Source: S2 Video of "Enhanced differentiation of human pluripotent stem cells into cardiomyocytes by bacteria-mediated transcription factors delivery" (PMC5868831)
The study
The authors use an attenuated Pseudomonas aeruginosa strain, whose type III secretion system injects proteins into host cells, to deliver five transcription factors (GATA4, MEF2C, TBX5, ESRRG and MESP1, together called GMTEM) as proteins into human pluripotent stem cells undergoing a cardiomyocyte differentiation protocol (activin A for 24 h, BMP4 for 4 days, then medium without added cytokines). They test what this delivery does to differentiation.

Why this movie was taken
It is a live view of a human induced pluripotent stem cell (iPSC)-derived culture on day 14 of the protocol, with GMTEM delivered once on day 5. It is a single panel that appears to be transmitted light, with a yellow tint; no fluorescent marker is described, so colour reports no protein. There is no untreated control in the movie. A watermark suggests a screen recording. Scale bar 200 µm. The frame interval and real duration are not stated, and no clock is printed.

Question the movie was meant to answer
What is the behaviour of the living culture at this stage, does anything change over the recording, and if so where in the field and with what timing?

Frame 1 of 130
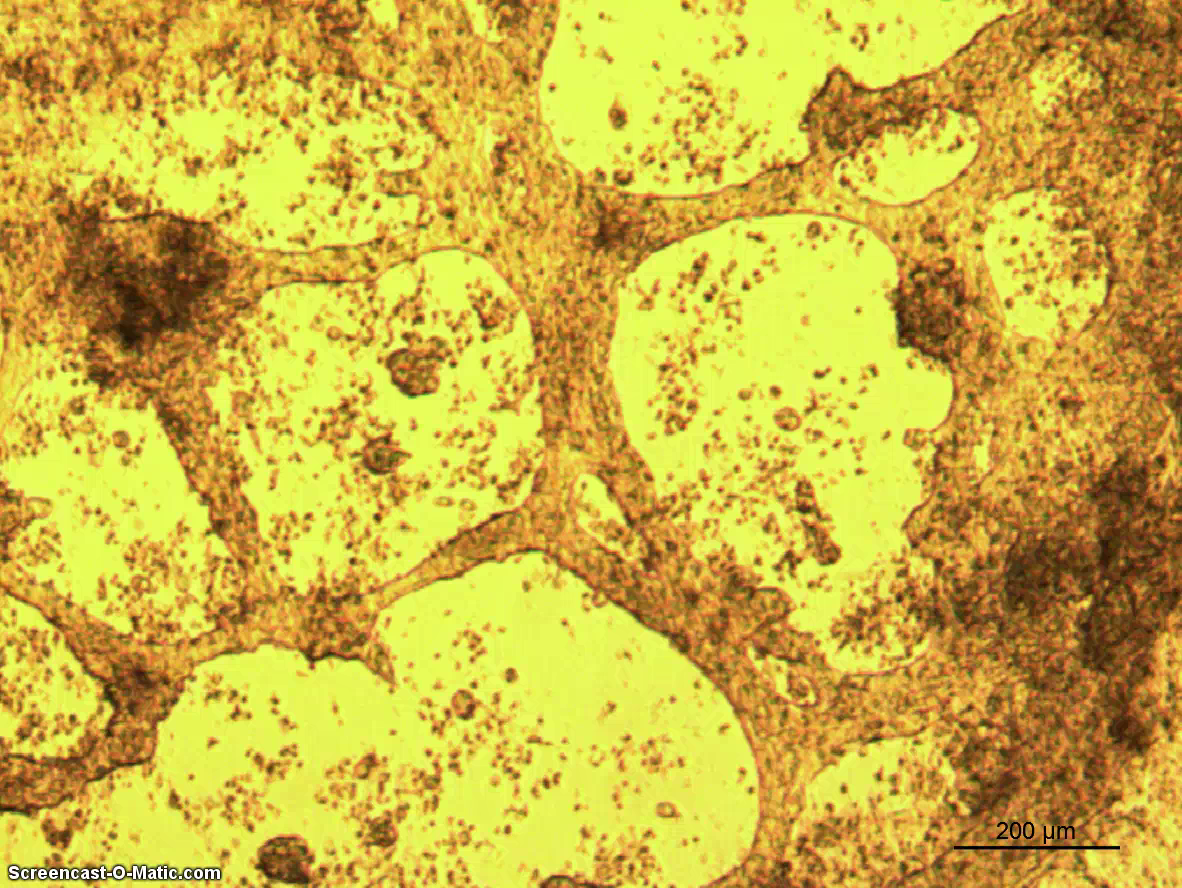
By day 14, these iPSC-derived cells have drawn together into a connected tissue: bands and sheets of tightly packed cells, with several dense, light-absorbing mounds where cells are probably stacked many layers deep. The bands border openings several hundred micrometres wide, and their smooth, concave margins suggest a sheet under tension that has pulled back from weakly attached regions. Round single cells and small clumps lie in the openings; they are probably dead or detached cells, common in cardiac differentiation, though without a control their loss cannot be attributed to the bacteria.

Activin A and BMP4 push pluripotent cells through mesoderm toward cardiac fates. The GMTEM proteins injected on day 5 should be largely degraded by now, so any lasting effect would have to be carried by the cells' own cardiac gene programme. In working cardiomyocytes, an action potential admits calcium, which triggers further release from the sarcoplasmic reticulum and lets myosin pull on actin; gap junctions pass the excitation to neighbours.

The recording can test whether this tissue contracts spontaneously, and whether separate strands move together. This still frame establishes continuous tissue that could carry such a signal, but neither its cell identity nor any beating.

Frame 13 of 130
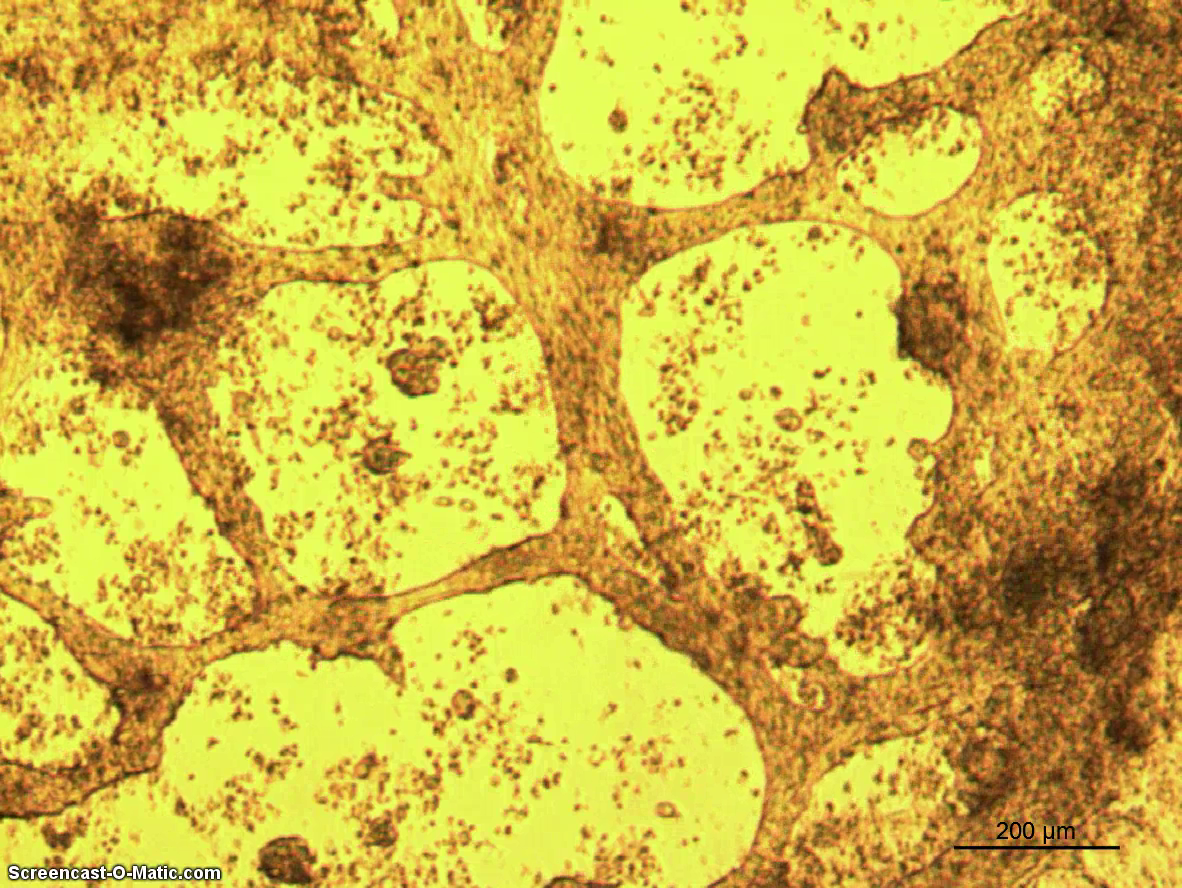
The tissue network is now visibly pulling. The junction where the central strands meet shifts by roughly 40 µm toward the dense sheet on the lower right, while the clumps and loose cells in the openings stay in place, so the tissue is deforming rather than the dish moving. An early shift of about 15 µm tails off into a pause, then about 26 µm comes abruptly in frames 12-13. The recording stands frozen for its first four frames, so the true speed of the early shift is unknown.

The strand above the junction lengthens, narrows and looks more streaked, suggesting that it is being stretched. The slit-like gap beside the junction narrows but stays open, so the active shortening probably lies in the diagonal strand or the sheet beyond. Margins of the upper openings follow by smaller amounts, and the mound on the far left barely moves, showing force spreading mechanically through connected tissue.

Calcium-triggered actomyosin contraction of cardiomyocytes fits the abruptness. A beat requires relaxation and repetition, however, and the early shift may be the tail of a preceding movement. Slower non-muscle contraction remains possible because the frame interval is unknown.

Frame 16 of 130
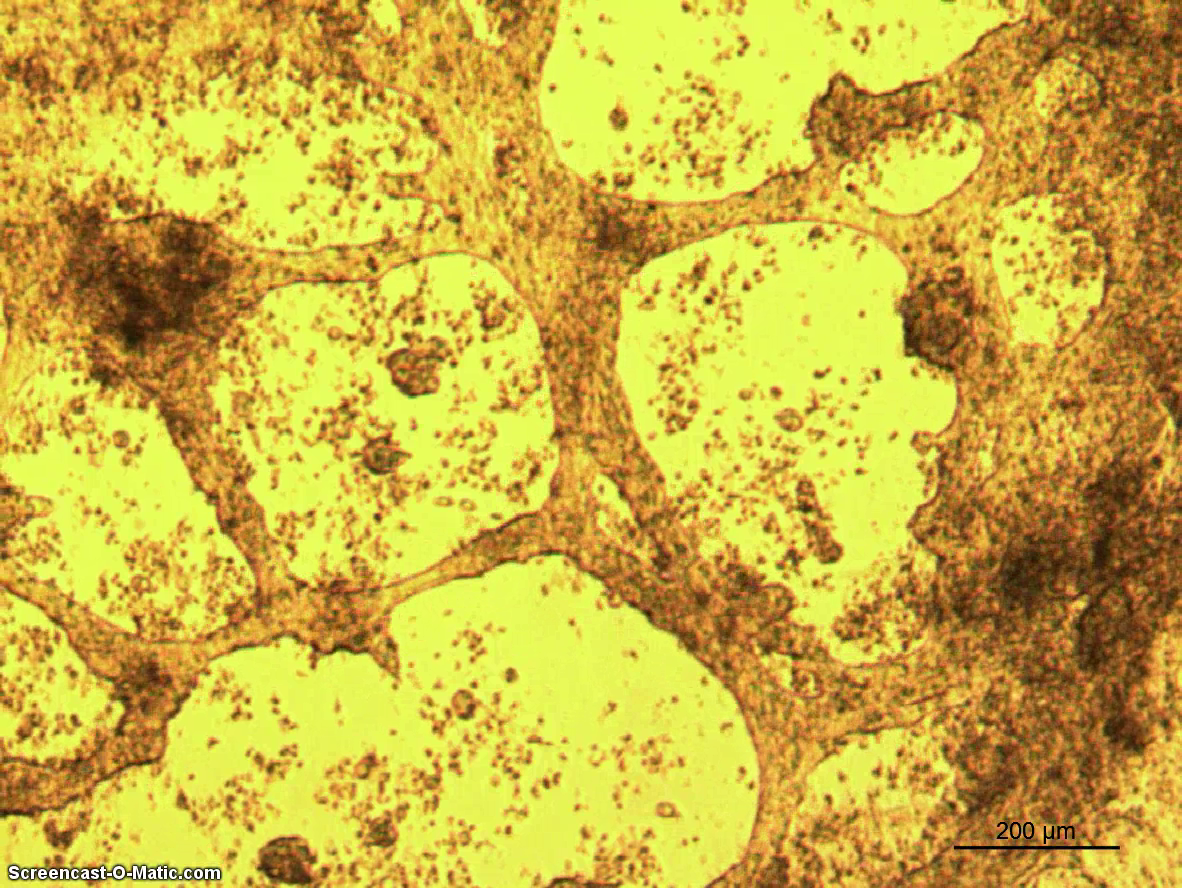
The tissue is now relaxing, so the earlier pull was reversible. Over the last two steps the central junction travels some 25-30 µm back, mostly upward and slightly left, recovering much of the roughly 40 µm shift. The strand above shortens and loses some of its streaking as its stretch is released. Loose cells and clumps stay put, so this is again tissue deformation.

Distant tissue reaches its peak later. The upper bridges, the small mound beside the opening and the lower-left strands are still being drawn in at frame 15, when the junction is already returning, and the far-left mound follows by about 3 µm at frame 16. Excitation arriving later or delayed mechanical drag could each produce that order.

The return is about as fast as the pull at this sampling, so elastic recoil of the stretched strands probably helps. In cardiomyocytes generally, SERCA returns calcium to the sarcoplasmic reticulum and the sodium-calcium exchanger expels some, so cross-bridges detach.

A contraction followed by relaxation within a few frames favours cardiomyocyte beating and weakens slow non-muscle remodelling, which would rarely reverse like this. One cycle does not show rhythm, and without a known frame interval the rate stays open.

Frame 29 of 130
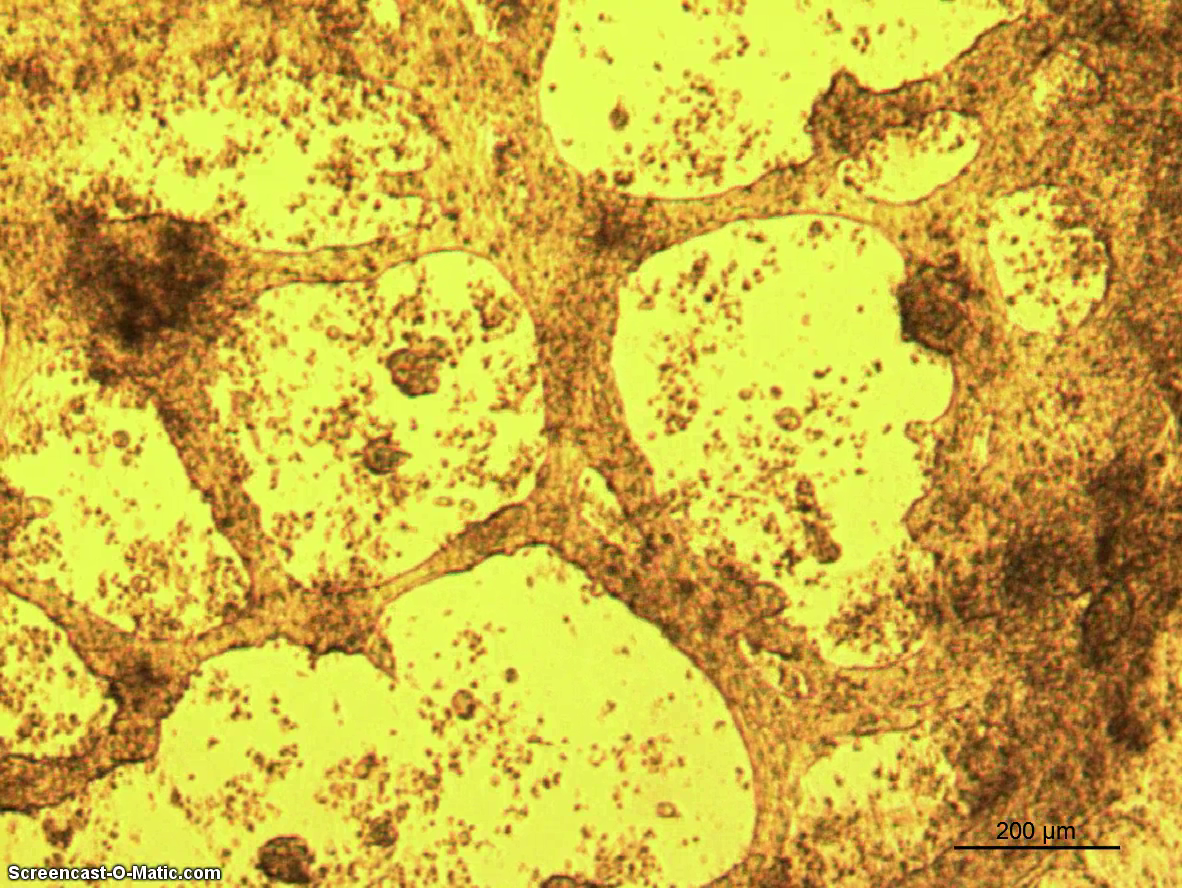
The tissue is relaxing in a second, separate stage, with no second pull visible. It hardly moves from about frame 17 to 22, then the central junction steps on up and to the left, about 20 µm for the whole interval and more slowly than the first recoil. That brings its total return close to the original 40 µm shift. Late detachment of the last cross-bridges as calcium falls, or viscoelastic recoil of cells and matrix, could give such a delayed stage. Rhythm is still unproven.

The sheet at lower right now shows where force was probably generated. Its margins spread away from its dense core: the small mound above rises about 17 µm, the protruding edge moves left into the opening, and the lower lip of the debris-filled pocket moves slightly down at the end, while the core hardly shifts. This outward spread suggests that the sheet itself had shortened toward its core, favouring it over the diagonal strand as the main source, with the strands largely stretched by its pull. It does not show where excitation began.

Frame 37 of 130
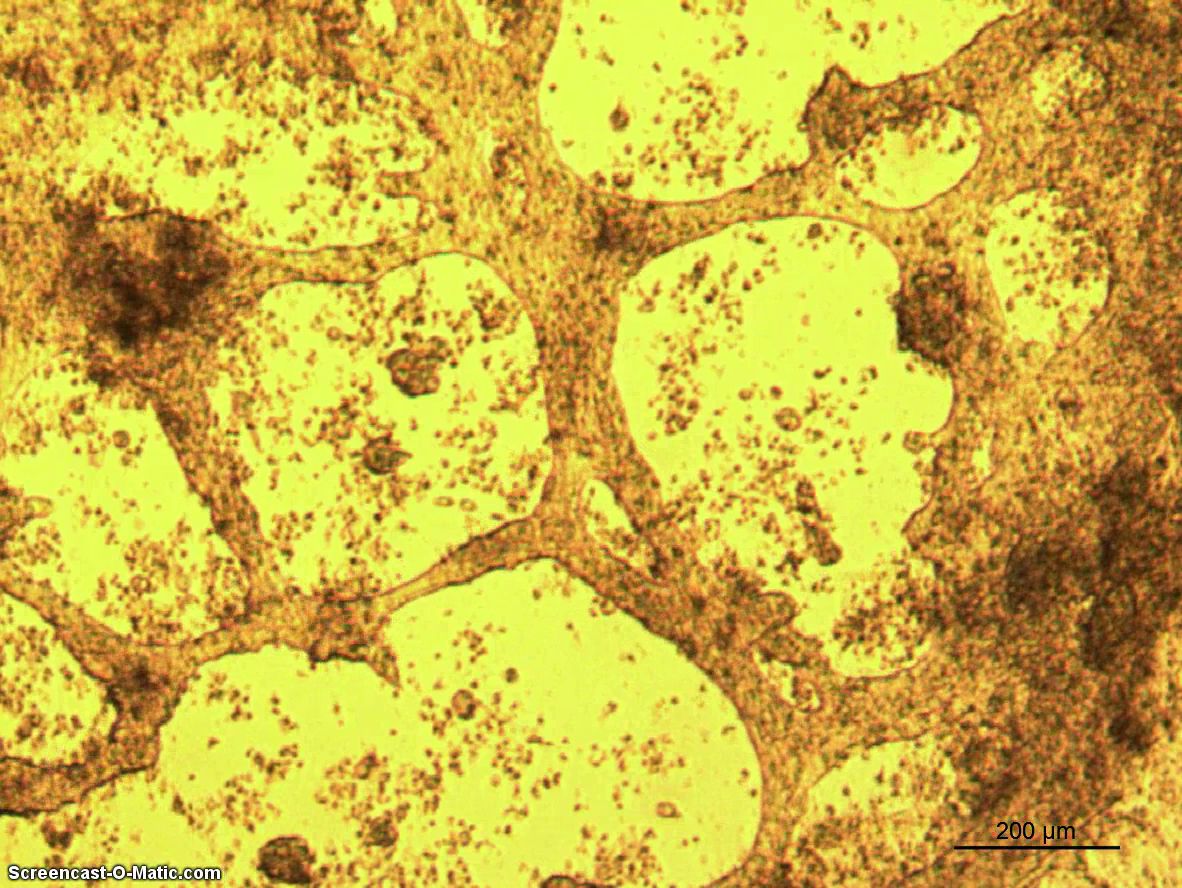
The tissue is moving again, but slowly, and this does not look like a second beat. The central junction first recoils some 8-9 µm farther left, to an extreme near frame 31, then reverses and moves about 20 µm down and right, with none of the abruptness of the first pull, while loose clumps stay in place. The lower-left strands swing about 10 µm left as well and turn back only after frame 35, so the reversal reaches them later.

The small mound and the debris pocket's lower lip both sink 10-15 µm, while the slit beside the junction and the small gaps in the diagonal strand open. The lower-right tissue is therefore moving downward together, not shortening toward its core as it did before.

The frame 29 position was thus close to an extreme of recoil rather than a settled rest, correcting my earlier reading. Tissue above and to the left may still have been pulling weakly and now be letting go, or stretched strands may have overshot and be rebalancing. The drift resembles the early shift that preceded the first contraction, so it may be a late phase of a repeating cycle. A new abrupt pull after a pause would support that; rhythm is still unproven.

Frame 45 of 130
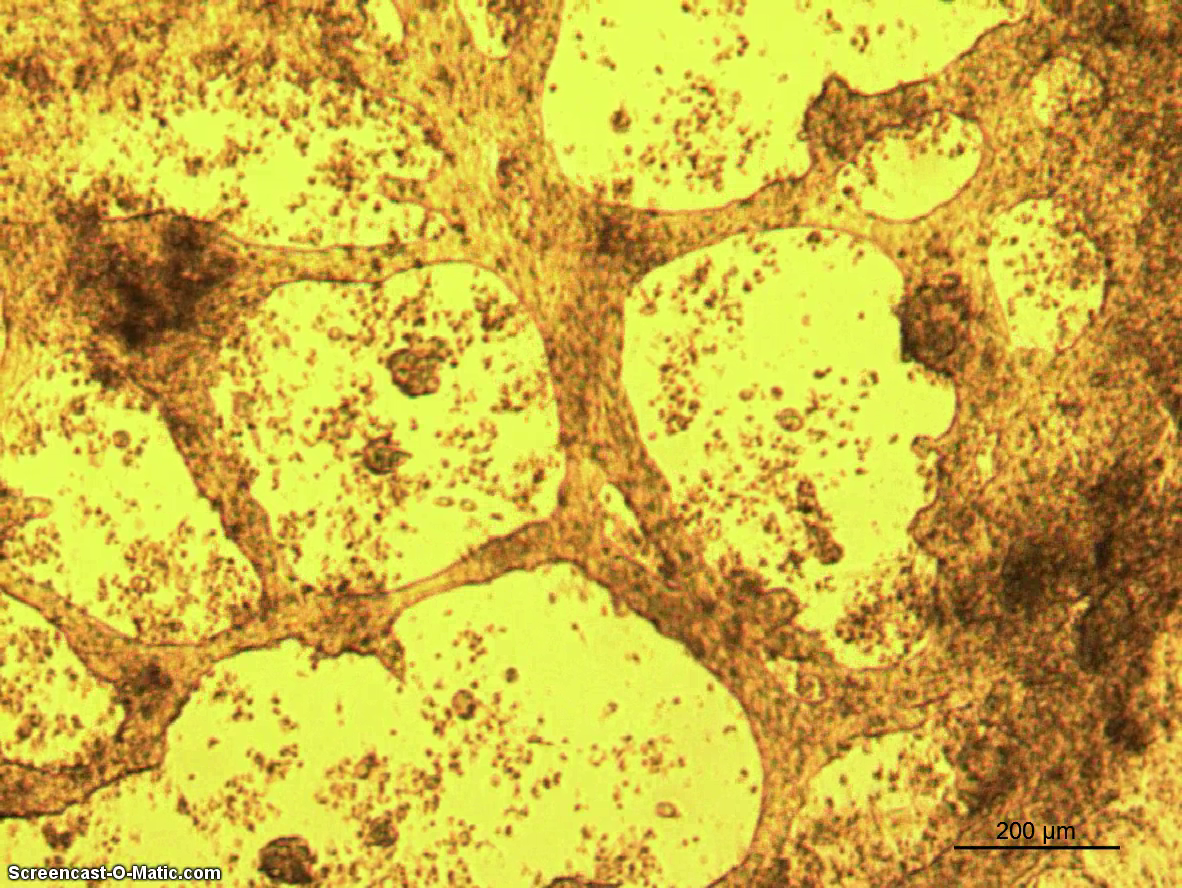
The tissue contracts a second time and is already starting to let go. The strands hold nearly still until about frame 41, begin to yield at 42, and the central junction reaches its peak at 44, about 26 µm right and down, close to where the first pull took it; loose clumps stay put. By frame 45 it has risen again by some 14 µm. The slit beside it narrows again, and the strand above becomes paler and more streaked where it is stretched.

Margins of the lower-right sheet converge on its core: the small mound above moves down, the protruding edge moves inward, and the pocket's lower lip rises. This supports the sheet as the main force source. The lower-left strands shift about 15 µm toward it, as they did at frame 15, while the far-left mound moves only about 4 µm. The pull therefore crosses the network but weakens toward the far left.

The two onsets lie about 30 frames apart, each preceded by slow drift and a pause, favouring recurrent, spontaneous cardiomyocyte-like excitation. Two beats cannot establish regularity; a third near frames 72-75 would support it. Electrical coupling across strands remains untested, because passive pulling could explain the distant movement.

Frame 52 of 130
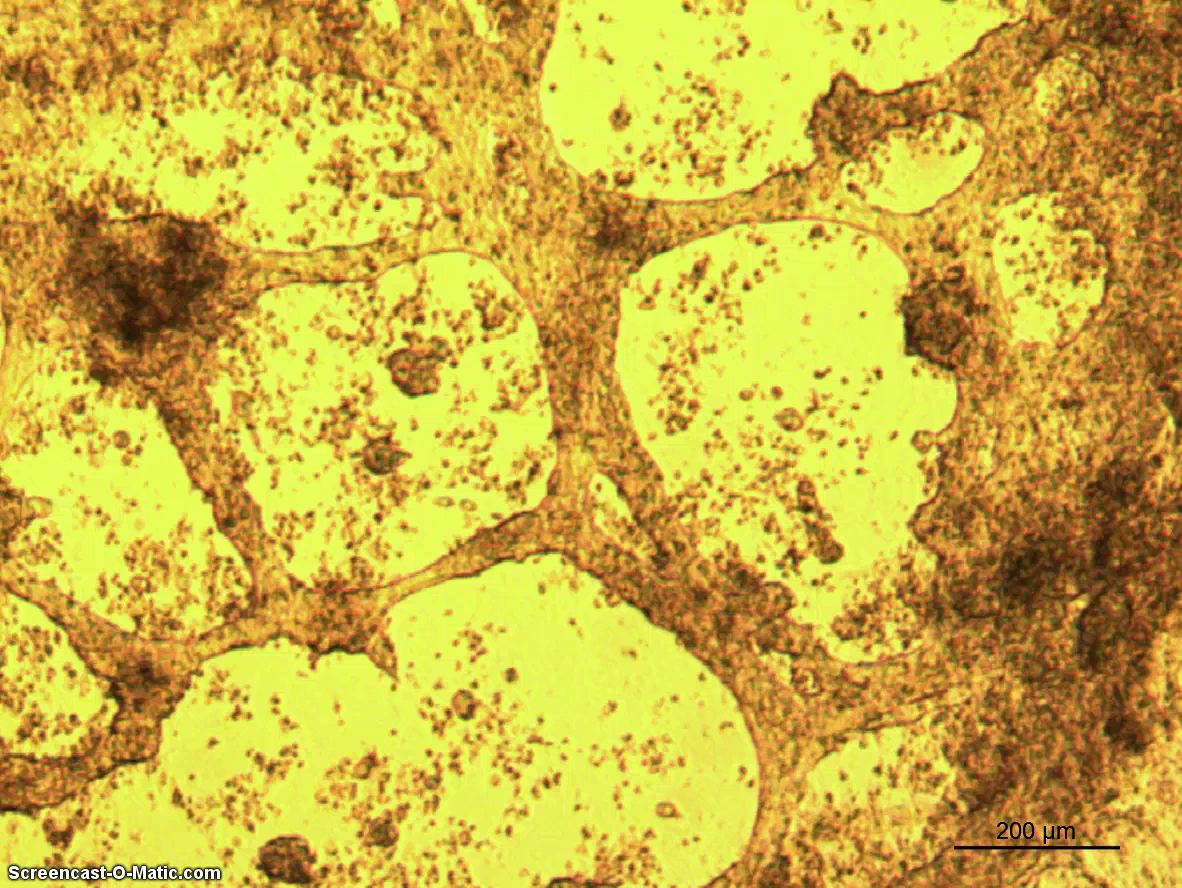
The tissue relaxes from its second contraction, completing another pull-and-release cycle. The central junction keeps returning up and left, mostly by frame 48, recovering about 17 µm since frame 45, then only creeps. The adjacent slit stays open and loose clumps stay put. As in the first beat, release follows the peak within a few frames, which strengthens the case for cardiomyocyte contraction; falling cytosolic calcium and elastic recoil probably drive it.

The far-left mound still moves toward the junction until frame 46, about two frames after the junction's peak, and then drifts back with the lower-left strands. The delay resembles the first beat and could be later excitation or slow mechanical transmission.

The lower-right sheet has not yet repeated its outward spread: its small mound moves up, but the pocket's lower lip also rises slightly rather than falling. The sheet therefore looks partly carried along by the recoiling network, so its role as the main force source is less certain than I suggested. Regularity still depends on a third beat.

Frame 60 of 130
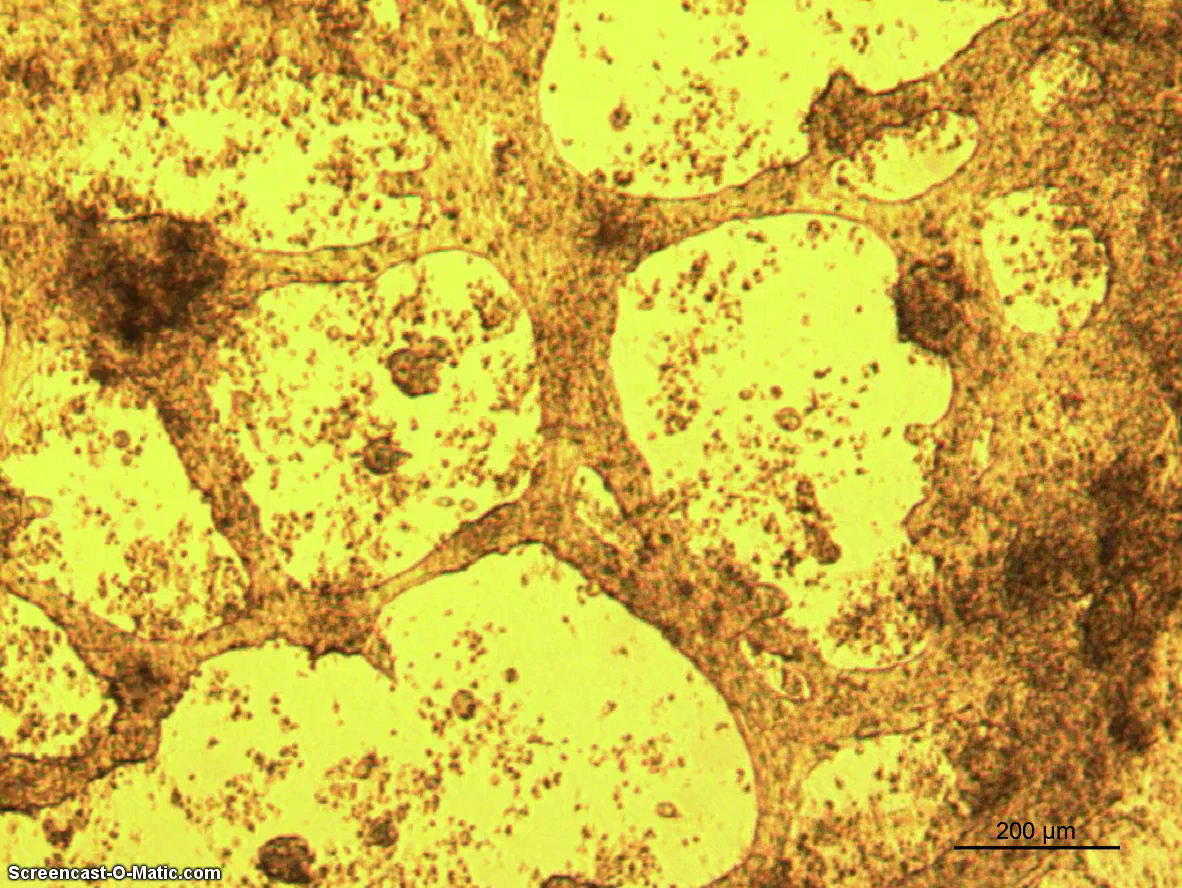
The tissue enters a second, larger phase of relaxation. It leaves its plateau gradually from about frame 53, then the central junction moves up and left, a total of about 20-25 µm by frame 60. That carries it beyond where it stood just before the second beat, much as it did near frames 29-31, so the slow drift before that beat was probably part of each cycle. Loose clumps and the far-left mound stay put.

The lower-right sheet now spreads from its core: its small mound rises, fastest at frames 56-57, the protruding edge moves left, and gaps in the sheet and diagonal strand open. The pocket's lower lip drops 5-10 µm, mainly from frame 58, after the mound. This restores the sheet as the likely main force source, which I doubted too soon at frame 52. Its cells probably release tension later than the network, perhaps because calcium falls later there; a weak pull from tissue above and left could also contribute. The repeated sequence favours stereotyped beating, but rhythm still needs a third beat.

